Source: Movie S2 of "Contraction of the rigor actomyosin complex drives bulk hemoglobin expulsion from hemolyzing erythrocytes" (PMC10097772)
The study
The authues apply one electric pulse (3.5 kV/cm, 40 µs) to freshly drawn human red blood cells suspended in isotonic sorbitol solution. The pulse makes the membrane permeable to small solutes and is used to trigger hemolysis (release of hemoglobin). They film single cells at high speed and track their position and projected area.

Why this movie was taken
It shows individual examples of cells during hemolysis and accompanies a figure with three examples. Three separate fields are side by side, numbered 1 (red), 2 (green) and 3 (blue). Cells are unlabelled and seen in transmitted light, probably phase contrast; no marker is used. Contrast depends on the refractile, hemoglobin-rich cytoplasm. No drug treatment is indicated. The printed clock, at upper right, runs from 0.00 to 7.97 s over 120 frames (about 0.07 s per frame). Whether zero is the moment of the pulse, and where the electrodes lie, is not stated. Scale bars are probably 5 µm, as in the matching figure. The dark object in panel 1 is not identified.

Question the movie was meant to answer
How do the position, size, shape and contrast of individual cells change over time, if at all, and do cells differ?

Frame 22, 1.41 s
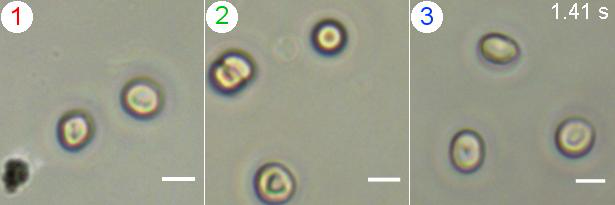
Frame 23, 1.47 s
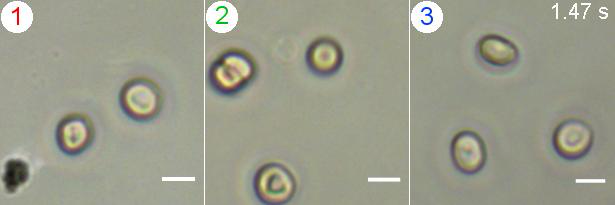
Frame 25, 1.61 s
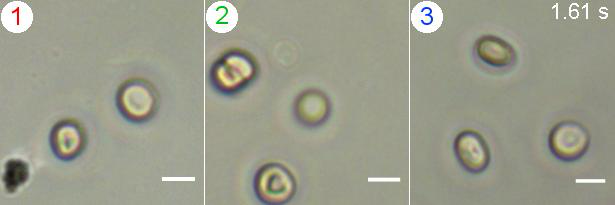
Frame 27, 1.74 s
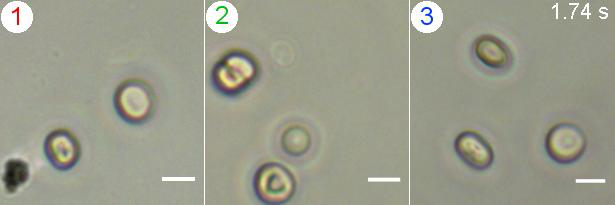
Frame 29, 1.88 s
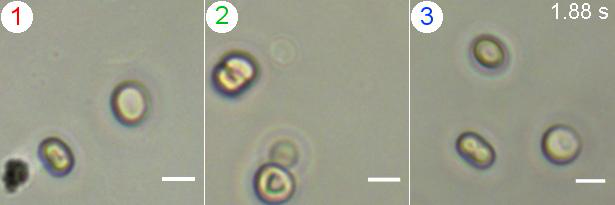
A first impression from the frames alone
Propulsion builds up over several frames in some cells but is strongest at once in another. Seen: panel 2's small cell takes steps of about 3, 3.7 and 4.5 µm before slowing, and panel 1's lower cell goes from about 4 to 5.6 µm. Panel 1's upper cell makes its longest step first (2.2 µm) and then declines. Contrast falls throughout. Established: inertia is negligible, so speed tracks the instantaneous drive. Inference: a fixed hole that drains should give its strongest push at the start, so a rising drive suggests a hole that widens over 0.1-0.2 s, an outside hemoglobin gradient that needs time to build, or lower drag as the cell leaves the glass. A partial first interval can explain one short step, but not two successive rises in panel 2.

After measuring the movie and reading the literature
Some bursting red cells take time to accelerate
When a swollen red blood cell bursts and is pushed off by its own jet of hemoglobin, some cells speed up over the first tenth of a second rather than at once, which the source paper already plots and explains by the hole widening.

First, what could not be tested: no movie shows the hole, the height of a cell above the glass, or a calibrated loss of hemoglobin. The steps below are measured; their cause is inferred.

A swollen red cell that bursts expels hemoglobin through a hole and is driven the other way. The first reader saw that some cells speed up over several frames while another is fastest at once. The pixels confirm this. Panel 2's small cell moves 3.05, 3.68, 4.41 and then 3.60 µm per frame; panel 1's lower cell 4.32, 5.34 and then 4.54 µm; panel 1's upper cell 2.19, 1.66 and 1.57 µm. Two successive rises are thus seen in 1 of 3 cells, one rise in 1 of 3, and none in 1 of 3.

Does this need a slowly widening hole? Only in part. A fit with free onset time shows that panel 1's lower cell is explained about as well by a prompt jet and a partial first interval, and that panel 1's upper cell fits an instant start best. Panel 2's cell needs a longer rise, but no exponential opening from 1 to 300 ms fits its sharp peak. Its ring pattern changes while it accelerates, so lifting off the glass, with lower drag, is a serious rival there.

Movie S3, filmed every 10 ms, gives 1 of 1 cell whose speed climbs from about 5 to 70 µm/s within roughly 60 ms as the hemoglobin plume grows behind it. That favours rising thrust over falling drag, though the plume accumulates and is not a flux. Movie S1 is inconclusive: 7 of 18 accepted tracks are fastest in their first interval. In Movie S4, 9 of 9 cells in ATP fade with little movement, so fading alone does not create apparent motion.

The source paper already has the main result. Fig. 3 prints rising speeds in two single cells, Fig. 4 plots a mean peak near 150 ms, Eq. 3 models an expanding hole, and Fig. 6 and the supplement name hole expansion as the cause. Fig. S2E shows a cell near peak speed almost at once. Per-cell rise times and wall drag were not found in the parts read. What remains is a small difference between individual cells, resting on very few tracks. The finding is real but ordinary, and its main explanation is already in print.

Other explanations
1. Falling drag, or turning in depth, as the cell lifts off the glass. For: panel 2's cell changes ring pattern and gains an outer ring as it speeds up; near-wall drag can exceed bulk drag 2-3 fold (established), while its rise is only 45%; the simple hole model fails there. Heading in the image plane is nearly constant over frames 22-25, but tilt in depth is untested. Against: a drag change alone would not give Movie S3's several-fold rise with a growing jet. About 20% overall, about 40% for panel 2; the two can act together.
2. Prompt jet plus partial first interval. Sufficient for panel 1 lower and possible for both panel 3 cells; not for panel 2 or Movie S3. About 15% as a general account.
3. Build-up of an outside hemoglobin gradient. No direct evidence; 9 of 9 cells in ATP lose contrast yet hardly move, which weakly argues against it. About 3%.
4. Tracking error or repeated frames. Unlikely, about 2%.

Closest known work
PMC10097772, the source paper, opened: same cells, same build-up and same hole-widening explanation. Left as new: only that 3 cells in this movie differ in early speed shape and that panel 2 does not fit a simple exponential opening. Zade-Oppen 1998, Marsden et al. 1981 and Lieber and Steck 1989 are cited there and were not opened. Five literature searches returned no other velocity-resolved study of hemolytic jets; no other paper was opened (hits such as PMC8778525 and PMC8121316 were seen as abstracts only).

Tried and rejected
Centroid tracking in panel 2: biased by a neighbour.
First Movie S3 fit: wrong seed; repeated. Its frames 24-26 contain a radius jump (106, 69, 26 µm/s), so 30 ms bins are used.
Resampling Movie S3 at 70 ms: rise-then-fall in 6 of 7 phases, first-longest in 1 of 7. That phase is preceded by visible early drift, so it does not fully mimic panel 1 upper.
My approximate reading of the paper's mean curve, sampled at 67 ms, peaks in the third interval in 58 of 67 phases and never in the first. This supports panel 2's timing but is against panel 1 upper.
Movie S1: only 18 of 2,921 tracks passed and many are jittery; 7 of 18 peak in the first interval, against a universal build-up.
Movie S4: first onset detection picked the wrong moment; repeated. Decoded every second frame, displacement in pixels only; 6 of 7 blebbistatin cells that fade still move 4-12 px, so only ATP is the no-motion control.
Contrast loss as hemoglobin flux: not used, since focus changes it.

